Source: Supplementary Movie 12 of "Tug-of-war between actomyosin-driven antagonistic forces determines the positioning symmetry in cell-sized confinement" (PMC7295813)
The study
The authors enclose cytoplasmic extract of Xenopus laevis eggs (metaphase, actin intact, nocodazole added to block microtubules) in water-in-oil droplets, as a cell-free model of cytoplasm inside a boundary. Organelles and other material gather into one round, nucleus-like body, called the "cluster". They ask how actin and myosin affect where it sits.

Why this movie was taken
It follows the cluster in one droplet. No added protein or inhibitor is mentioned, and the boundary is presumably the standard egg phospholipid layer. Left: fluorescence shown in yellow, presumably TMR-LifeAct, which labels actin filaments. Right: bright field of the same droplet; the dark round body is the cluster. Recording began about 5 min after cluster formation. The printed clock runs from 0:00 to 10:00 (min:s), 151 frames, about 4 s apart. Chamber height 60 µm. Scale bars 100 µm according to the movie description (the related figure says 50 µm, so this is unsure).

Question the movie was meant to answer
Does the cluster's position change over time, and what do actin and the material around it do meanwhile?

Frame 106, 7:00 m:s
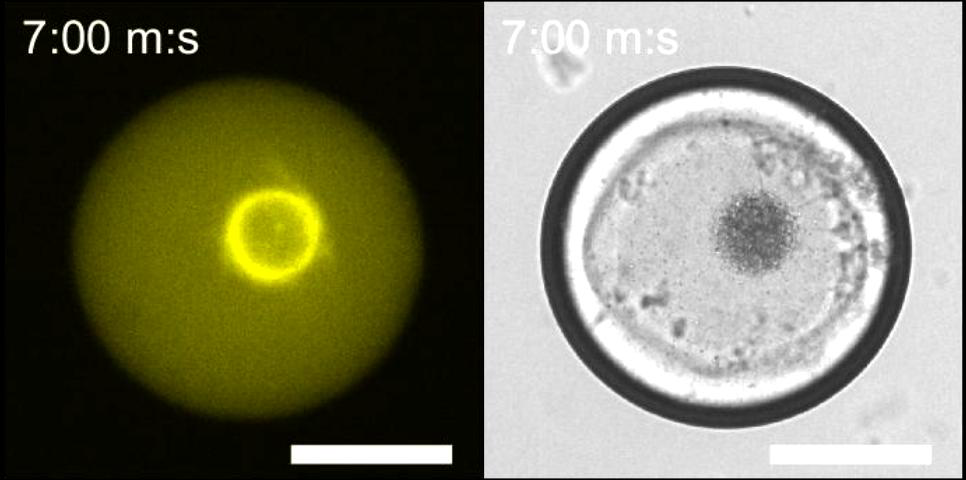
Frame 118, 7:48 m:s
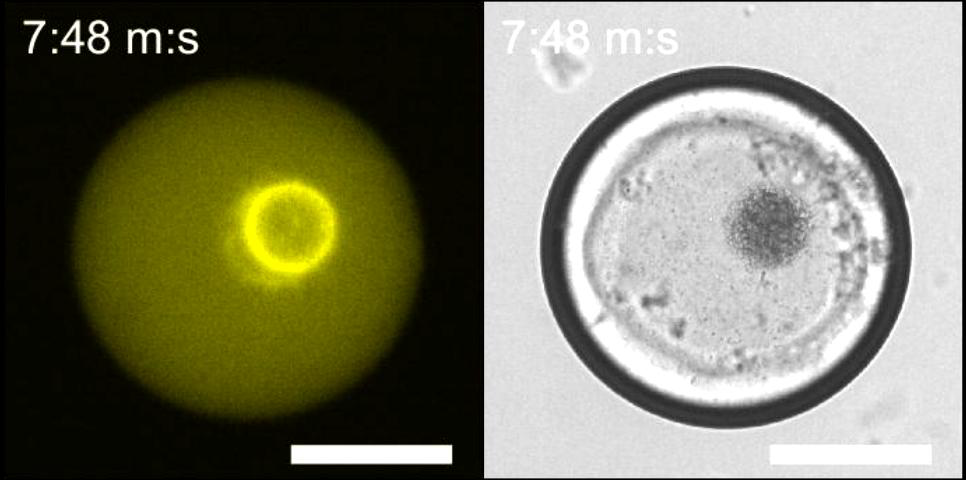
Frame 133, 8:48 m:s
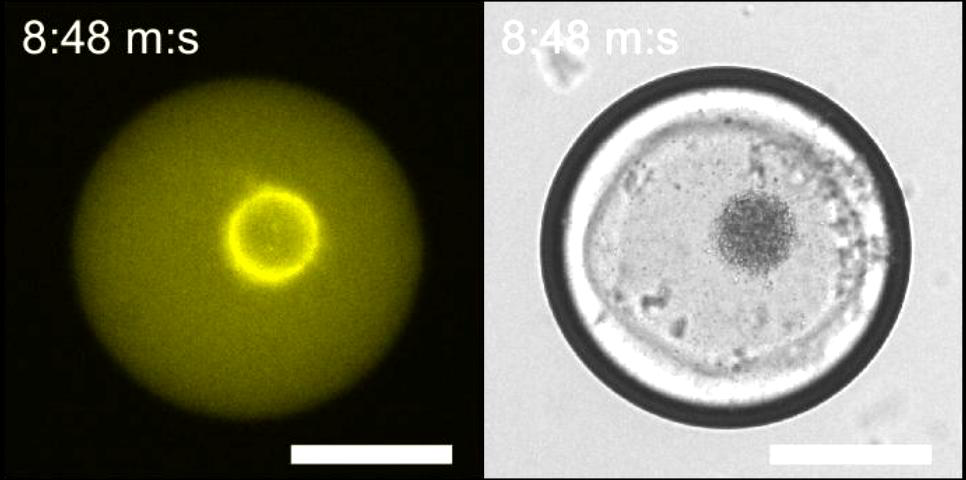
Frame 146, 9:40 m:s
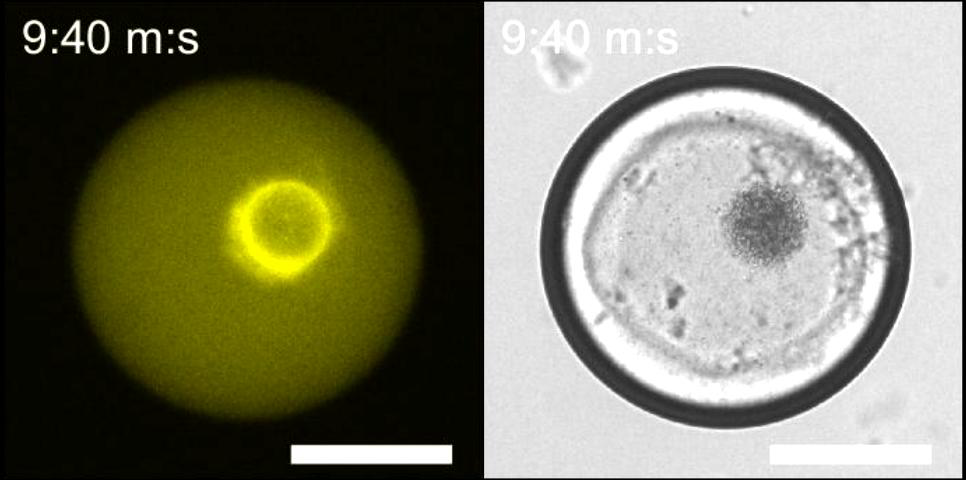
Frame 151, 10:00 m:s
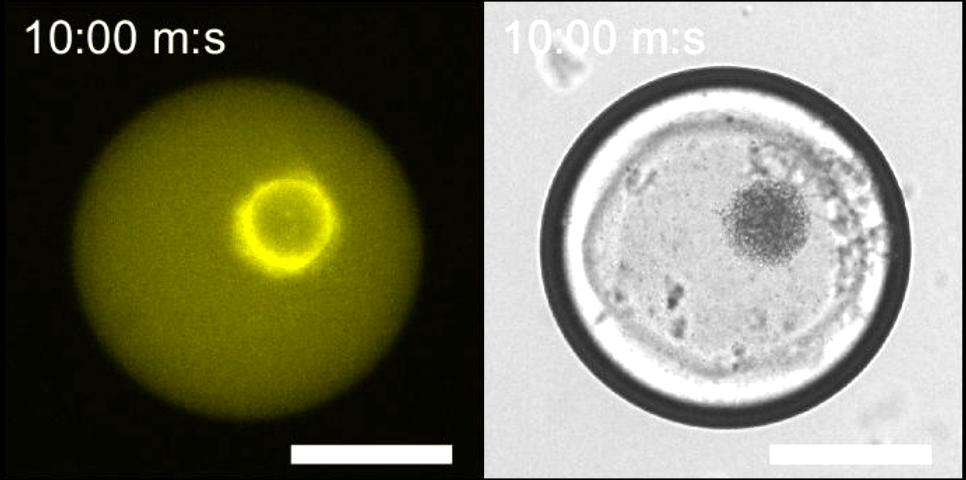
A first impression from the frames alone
The last actin wave arrives on time, but the cluster creeps outward toward it instead of being driven inward. Seen: in earlier cycles, boundary-side actin reached the shell as the cluster turned inward. From about 9:16 a new boundary-side haze forms. It reaches the shell by 9:36-9:40 and gathers into a low spur on the upper flank. The offset nevertheless grows from about 0.26 to 0.28 of the droplet radius by 10:00, mainly toward the upper deposit, with no return nearly a minute after departure. Inference: once a mechanical link to the boundary is strong enough, the same contracting network may pull instead of push, so a wave's effect could change sign. This may be an early step toward losing the oscillation and being captured at the edge, but the movie ends before that can be seen.

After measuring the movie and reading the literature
Last actin wave fails to push cluster inward
In one droplet of frog-egg cytoplasm an organelle cluster moved inward after each of six near-side actin waves, but during the seventh it crept slightly outward; the push had already weakened in the wave before, and the recording stops too early to tell a lost return from a late one.

What cannot be tested comes first. This is one droplet and one event: 1 of 7 near-side actin waves is accompanied by outward cluster motion, and the movie ends before the outcome. None of five other movies opened was found to show a repeatedly oscillating cluster, and there is no cut or force readout here.

Seen: the seventh near-side wave arrives on schedule, 92 s after the sixth, and is the brightest. The cluster nevertheless creeps outward, from about 0.26 to 0.28 of the droplet radius in bright field and 0.28 to 0.30 by the inner edge of the actin ring. Haze and drift do not explain it.

The failure is gradual. Velocity at the seven near-side peaks is -2.7, -2.9, -3.1, -2.3, -2.1, -1.0 and +0.6 px per frame. In cycle 6 the cluster lingered about 40 s before a full return; the movie stops 40 s after the last outward peak. A late return and a lost return are about equally likely, and the cluster has not passed its earlier outer limit.

A possible reason is timing. In 6 of 6 successive pairs the delay from the far-side front to the next near-side front shrinks, from 58 to 30 s at fixed droplet positions after glare correction. The near wave increasingly meets a cluster still under the influence of the far wave. This is correlation across six cycles, and it is not enough: a model trained on cycles 1-5 predicts inward motion at the last peak. The far front is also still some distance away when outward motion begins, which speaks against a simple contact push.

The other candidate is a bridge to the upper deposit. The final motion is toward it and an actin spur forms on that flank. But the strand is darker at the last inner turn only 8-20 px above the cluster, not at 6-12 px, and in cycle 1 a dark signal nearly as strong accompanied a normal return. A link is plausible, not shown. A change of sign of the wave's own effect goes beyond the data: a weaker net push plus a separate pull gives the same track.

The source paper plots this creep in Fig. 4b without comment in the passages I read. Its model has a colliding wave break the bridge and carry the cluster inward, so the last cycle is a possible exception. The idea that anchoring makes a contracting network pull rather than push is already in Ierushalmi and colleagues (PMC7173961). What remains new is small: one missed or late return, preceded by a shrinking far-to-near delay. Longer recordings of several oscillating droplets, with a cut of the upper strand during a near-side wave, would decide it.

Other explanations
Mechanism (sums with the best account to about 100%):
1. Bridge pull alone, as the first reader proposed (about 25%). For: upward creep, spur, laser-cut recoil in another droplet (Movie 14). Against: gradual weakening from cycle 4 on, mixed strand contrast, a strand present from cycle 1.
2. Far/near overlap alone (about 20%). For: 6 of 6 shrinking delays. Against: misses the sign of the last motion.
3. Changed wave geometry or other (about 8%). For: near-side actin at 320 degrees falls from 20-34 to 1-11 grey levels after cycle 3 while 20-60 degrees brightens. Against: a push from right or upper right should not move the cluster up and outward.
4. Drift, haze or tracking artefact (about 2%). Against: bright-field and inner-ring tracks and fixed centre agree.
Separate question, outcome: a merely late return as in cycle 6 is about as likely as a lost one. For: cycle-6 dwell of 40 s. Against: then the cluster was drifting inward, now outward.

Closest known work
Nearest opened: PMC7173961 (Ierushalmi 2020, opened). Same: an anchored contracting network pulls the aggregate to the boundary, an unanchored one pushes it away, detachment reverses the force. Differs: steady contraction, no periodic waves.
PMC7295813 (source, opened): same droplet and trace, wave push against bridge pull; waves given a centering role only.
PMC13639344 (2026 review, opened): waves reset bridges; with PIP2 and a peripheral cluster, waves from the cluster side are absorbed while opposite-side waves continue. Differs: no oscillating cluster with a missed return.
PMC5067607 (search only, not opened): boundary attachment steers contraction.
Left as new: one missed or late return in one droplet, and the shrinking delay between far and near fronts before it.

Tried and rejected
Haze bias (real for the 9:20-9:36 blob dip; creep survives). Droplet drift. Late last wave (92 s interval). Cluster glare as the source of the delay trend: glare is 24 grey levels at 52 px and under 1 by 92 px; the trend survives correction. Failed or adverse: the 53-62 px annulus gave extra peaks and no usable delay series, and three outer near-boundary strips gave wrong or blended last peaks (542-556 s). Strand strengthening as a clear cause (absent at 6-12 px; my earlier single-annulus increase, a check, was partly measured on other dark material). Deposit registration as a strain gauge (jump between frames 133 and 139). Wave-by-wave comparison in Movies 10 and 11 (fronts not separable); Movie 13 tracking unstable; Movie 2 offsets contaminated by wave light.

